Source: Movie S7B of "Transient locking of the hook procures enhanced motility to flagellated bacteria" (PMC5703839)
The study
The authors film fluorescently labelled flagellar filaments of swimming bacteria in soft agar and in a lyotropic liquid crystal (about 12 wt% DSCG), which confines swimming to a line along its alignment axis. They ask how bacteria change swimming direction in restrictive surroundings.

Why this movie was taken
It appears to belong to a supplementary section with further examples of single bacteria in the liquid crystal. The strain is most likely Salmonella EM800, which has one flagellum; strain and medium are inferred, not printed. Green is Alexa Fluor maleimide dye on a cysteine-modified filament protein (FliC). Single panel; no scale bar. The circular-arrow icon at lower left, whose colour and style change, probably gives the authors' assigned rotation direction; its key is not available. The printed clock runs from 0.00 to 4.68 s over 157 frames, about 0.03 s apart. The paper infers rotation direction from filament shape (pitch and diameter).

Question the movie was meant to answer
How do the shape, position and movement of the filament, and the movement of the cell, change over time, and how does this relate to the direction of motor rotation?

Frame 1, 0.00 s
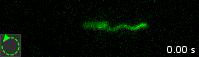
The system is a single swimming bacterium, probably a *Salmonella* cell with one flagellum. In its envelope, an ion-driven rotary motor turns a flexible hook, which turns a long helical filament of FliC subunits. From other work, counterclockwise rotation keeps the filament in its left-handed "normal" form, which pushes the cell body ahead. When the chemotaxis protein CheY-P binds the motor's switch, rotation turns clockwise, and the torque can convert the filament to right-handed forms with shorter pitch, such as curly. In open liquid a peritrichous cell then tumbles and reorients. Here the aligned liquid crystal presumably leaves it only a line to swim along, so the experiment asks how filament form, thrust and cell travel change when the motor switches.

At this moment the filament extends from one end of the cell, roughly along the body's axis. The dye on FliC shows it as an open wave of about two and a half turns, next to a broader, diffuse glow that is most likely the cell body. The glow is brighter toward the filament, so the filament's base probably lies along that half of the cell. Each turn is about two-thirds as long as the body, which fits the normal form and so suggests counterclockwise rotation, though without a scale bar this is tentative. One frame cannot show whether the cell is pushed, pulled or stalled; its displacement relative to the filament will tell.

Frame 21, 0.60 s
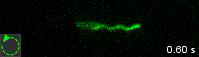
The motor is driving the cell steadily forward, and the filament is pushing it. The body leads and the filament trails, and both advance together along their shared axis by about 0.3 body lengths in 0.6 s, near 0.5 body lengths per second, with no pause or reversal. The filament keeps its long-pitched wave, and the crests run from the body toward the free end, as expected of a turning helix that drives medium backward and the cell forward. A pushing filament that stays in a normal-like shape strengthens the reading of counterclockwise rotation, and the authors' unchanged icon is consistent with one sustained direction. CheY-P is therefore probably not holding the switch in its clockwise state.

The crests pass at roughly 5-6 turns per second. A much faster spin hidden by the frame rate is unlikely, because it would smear the wave within a frame. In other work the *E. coli* motor holds nearly constant torque up to almost 200 Hz (PMC11539103), so, even allowing for unseen counter-rotation of the body, this motor probably works under heavy load near its stall torque. High drag in the liquid crystal is the likely reason that the cell moves so slowly, whereas *Salmonella* in water typically covers many body lengths per second.

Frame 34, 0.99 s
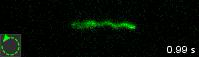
The motor keeps turning in the same sense, and the filament continues to push the cell along the same line. Body and filament advance together by about a fifth of a body length in 0.39 s, the same pace as before, so thrust and drag appear balanced with no sign of a switch. The filament also keeps its length and long pitch, which means its FliC subunits probably remain in the normal, left-handed packing. That fits sustained counterclockwise rotation and the authors' unchanged icon.

The wave still travels toward the free end, completing about two and a half turns. A screw gripping its medium without slipping would advance one pitch per turn, but this cell gains only about 0.3 of a pitch in total, or little more than a tenth of a pitch per turn. The helix therefore slips strongly, as expected when one thin filament has to drag a whole cell body through a resisting medium. The slow travel thus has two visible parts: few turns per second, which points to a heavily loaded motor, and little advance from each turn.

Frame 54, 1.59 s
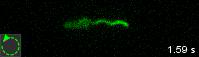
The motor is still turning without a switch, and the filament keeps pushing the cell body ahead along the same line. Body and filament advance together by about 0.3 body lengths in 0.6 s, the same pace as before, with no stop or reversal. The crests keep running toward the free end, so the helix makes about three turns while the cell gains less than half a pitch. That supports the earlier inference of strong slip.

The wave stays shallow and regular, with no local change of pitch that would suggest FliC subunits switching packing, and the authors' icon is unchanged; counterclockwise rotation of a normal filament remains most likely. The spacing of the crests, still about two-thirds of the body length, is the same along the exposed filament, so motor torque is being carried through to the free end without twisting any segment into another form. The wave looks sharper late in the interval, but the filament turns at about the same rate, so better focus is a more likely reason than slower rotation.

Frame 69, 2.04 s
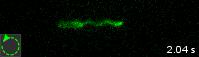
The motor keeps turning the same way and the filament keeps pushing, so the cell is still in one uninterrupted run. Body and filament advance together by slightly more than a fifth of a body length in 0.45 s, close to the earlier pace. The body's edge seems to gain a little more than the filament's tip, but it is too diffuse to say that thrust rose.

The filament keeps its crest spacing, about two-thirds of the body length, and its overall length while the wave runs on toward the free end at between five and six turns per second. The FliC lattice is thus rotating as a stable helix under load, without converting to a shorter-pitched form. With the authors' icon unchanged, counterclockwise rotation of a normal-type filament remains the best reading.

In the very last step, to 2.04 s, the crests advance less than half as far as their average. That is within the frame-to-frame scatter and is not yet evidence of a change in the motor. The filament is also fainter by the end, especially near the body; its rotation has not sped up, so a slight loss of focus is the simpler reason.

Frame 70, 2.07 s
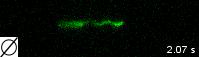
The long counterclockwise run is probably ending. The filament's crests, which had been running toward the free end, hardly move in this step, so the filament is no longer being spun at its usual rate. The authors' icon changes at the same time from the rotation arrow to a struck-through circle, which may mean no rotation or that no direction could be assigned. One 0.03 s step cannot prove a stop, since single steps vary and at the earlier pace the cell would advance too little to see.

The filament remains extended with a similar wave, so the FliC lattice shows no clear conversion to a curly form. A simple halt would remove torque without applying the reverse twist that could convert it. Without drive, drag should stop the cell almost at once, because inertia is negligible at this scale.

The motor's switch ring is thought to flip quickly; one model gives about 60 ms on average (PMC3359969). This could be a motor caught between directions, one that has already reversed but whose torque has not yet reached the outer filament, or one stalled by high load. The next movement should help distinguish them.

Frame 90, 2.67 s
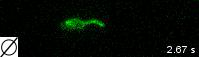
The filament is folding back over its own cell, starting from its base, so it has stopped acting as a propeller. The base portion, seen as a bright front, moves forward over the body by about a third of a body length until it nears the leading pole. Meanwhile the free end is drawn smoothly toward the body by about four-fifths of a body length, between two and three times the swimming pace. The exposed filament roughly halves while the FliC signal over the body rises by about 70%, so the missing length now lies along the cell. The body stalls, slipping back by no more than about a tenth of its length.

The outer filament keeps its long-pitched wave, but the crests now move with the tip instead of running along it; the distal helix is being dragged with very little spin. Torque is therefore probably bending or rewinding the base rather than turning the whole helix. Clockwise rotation after CheY-P binding is a likely cause, but the motor is not seen. In *Pseudomonas putida*, wrapping likewise begins with strong bending near the attachment (PMC5711944). Here no separate wraps are resolved, and tilt out of focus is less likely because the tip stays sharp.

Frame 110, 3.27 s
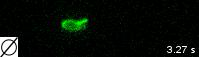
The filament is now almost entirely gathered onto its own cell, and the cell has stopped travelling. The free end draws in by another two-thirds of a body length, fastest in the first 0.2 s; it then pauses from about 2.8 to 3.0 s and creeps on more slowly, leaving only a short stub. The body's far pole stays nearly in place throughout. The filament is therefore moving relative to a stalled cell rather than the cell backing over it.

As the last half-turn disappears, its crest stays fixed while the tip runs back along the curve the filament already occupied, instead of swinging around the axis. The filament is thus threading backward lengthwise, pulled from its base side, probably by motor torque. The FliC signal also brightens over the body and sharpens at the far pole, where the folded part appears to turn. This supports the stored length lying along the cell as a fold, a wrap around the body or a wide coil. No separate turns are resolved, so those forms cannot be told apart.

Thrust is presumably absorbed in this rearrangement, so a switch need not bring immediate reversal. The authors' icon still assigns no direction.

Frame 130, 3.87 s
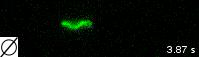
The filament is still turning over along its own cell: its free end travels forward to the leading pole while a new bend grows out at the opposite, rear end. The last stub draws in by about 3.5 s. A dense FliC signal along one flank then shortens toward the leading pole, as expected if the free end slides along the body, and reaches it at about 3.8 s. From about 3.5 s a strand along the other flank becomes distinct and extends about a quarter of a body length beyond the rear pole, back toward where the filament first trailed.

The outline on both sides of the cell therefore gives way to a single open wave. This looks like a folded or loosely wrapped filament whose first fold is undone as the tip passes it, while the part near the base pushes out a second fold at the rear. Motor torque is a likely driver, though elastic recoil is possible, and the attachment point is not resolved. The bright filament now overlies the cell and hides its fainter glow, so the body cannot be followed separately. The far end of the labelled structure stays in place, so the cell has not clearly reversed, and the authors still assign no direction.

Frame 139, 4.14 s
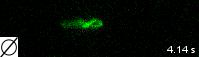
The filament is being drawn off its cell toward the rear, folded back on itself as a hairpin. The rounded bend behind the cell moves rearward by about 0.4 body lengths in 0.27 s, around three times the pace of the first run. The other end of the bright strand leaves the leading pole and slides along the body by about 0.8 body lengths, roughly twice as far as the bend. That two-to-one ratio is what a hairpin predicts when the base stays with the cell: the bend advances, and the trailing free limb is hauled after it. The two limbs beside each other give the rounded loop and the sharp oblique strand.

As the strand leaves, a faint, broad glow comes back into view with the brightness and extent of the cell body in the first run, so it is most likely the uncovered body. Its leading pole stays nearly in place, and the labelled structure is longer mainly because the filament now reaches further back. In *P. putida* a loop likewise opens near the hook and grows between body and filament as a wrapped bundle unwraps (PMC5711944). Motor torque at the base probably drives the bend here too, but no helical rotation is seen, and the authors still assign no direction.

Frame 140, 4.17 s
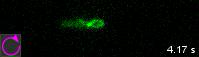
The filament is still being pulled through its hairpin bend; the authors now assign a direction, because the struck-through circle gives way to a curved arrow that appears to run clockwise. If so, CheY-P has probably biased the switch clockwise. When the motor actually switched is not shown: the filament may have been rearranging under clockwise torque for some time, or the motor may have changed state more than once during the unassigned period.

In this step the end of the bright strand moves rearward by about a tenth of the labelled length and the rounded bend by roughly half of that. This continues the unequal motion of a free limb drawn around a fold. The apparent crossing of strands is explained by the two limbs of the hairpin lying side by side, so it is not evidence for a tightly pitched coil or a curly helix. The faint glow of the cell body, now clear of the bright strand, stays nearly in place.

The frames therefore show no regular rotation of the filament and no travel of the cell at the moment the arrow appears. The assigned direction rests on the authors' judgement; a new wave pitch or sustained movement of the body would support it.

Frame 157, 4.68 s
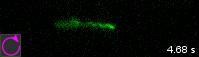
The filament has unfolded into a trailing tail at the pole where it first trailed, and it now has a shorter wave. The hairpin's free limb keeps moving about twice as fast as the bend, giving an open ring at 4.26 s and a hook by about 4.35 s, until the tip passes the bend at about 4.4 s and the filament lies extended. From 4.44 s its crests are spaced at just over a third of a body length, about half the first-run spacing, with smaller sideways excursions, and the exposed part is about a seventh shorter. FliC subunits have therefore probably repacked into a curly-type helix, which fits clockwise torque and the authors' arrow. In other work curly filaments are right-handed, with about half the normal pitch and a smaller radius (PMC7522084).

The body moves about a quarter of its length in its original direction, with the filament behind it. Most of this comes while the hairpin opens, slightly faster than the first run, so the backward sweep of the filament may itself push the cell. After about 4.47 s the body advances only slowly. A right-handed helix turned clockwise would also push, but the frames are too few to show its rotation or a steady second run.

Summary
The bacterium swims by turning a motor-driven FliC helix. From other work, CheY-P biases the motor clockwise, and the filament's handedness helps set thrust direction. From 0 to about 2.04 s, a long-pitched filament trailed, its wave running toward the tip at 5-6 turns per second, and pushed the cell one body length along the aligned medium; its form and the authors' arrow suggest counterclockwise rotation. At 2.07 s the wave stopped running and no direction was assigned. The cell stalled while the filament folded from its base over the body, its free end reaching the leading pole at about 3.8 s. A new bend then grew out at the rear and hauled the free end after it as a hairpin, so the filament returned to its original side by about 4.4 s. The arrow appears clockwise from 4.17 s, and from 4.44 s the filament has about half its former wave spacing. The body advanced about a quarter of its length in the original direction, mostly while the hairpin opened. Clockwise torque probably drove the rearrangement, but the motor itself was not seen.

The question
Partly answered. Frames from 0.00 to 2.04 s clearly link a trailing, long-pitched, rotating filament to forward pushing. Frames from 2.07 to 4.41 s clearly show the filament turning over along its cell and back, with little spin of the outer filament while it is drawn in and almost no travel until it unfolds. At 4.44-4.68 s the filament trails at the original end with a shorter wave, as expected of a right-handed curly helix turned clockwise, which would also push. Opposite rotation can therefore leave travel direction unchanged; in another of this study's movies (S4A), a cell whose icon changes from the same dashed arrow to the same solid arrow keeps its direction, with a shorter wave and more than twice the speed. Here, however, rotation sense still comes from the icon and filament shape, and after unfolding the cell moves too slowly and briefly to establish a second run.

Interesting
First, the filament went to the front of the cell and came back to where it started. In swarms, a switch to curly filaments instead accompanies backing up (PMC7326100). Drag in this medium may favour folding or wrapping; in other bacteria wrapping helps cells leave tight spaces (PMC5711944). The double fold is fairly certain; whether it encircled the body is not. A membrane dye with fast three-dimensional imaging could locate the filament and its attachment.

Second, the transition lasted about 2.3 s, whereas a model of the motor's switch gives about 60 ms (PMC3359969). Drag may delay the filament after a rapid motor switch, or the motor may have paused or switched repeatedly. The duration is clear, the cause is not. CheY mutants locked in either direction, and varied DSCG concentration, could separate these.

Third, during the first run the helix made about eleven turns while gaining about one and a half pitches. This suggests strong slip and a heavily loaded motor, perhaps because the body's drag outweighs the grip of one filament. I am moderately sure; faster imaging and cells of different lengths would test it.

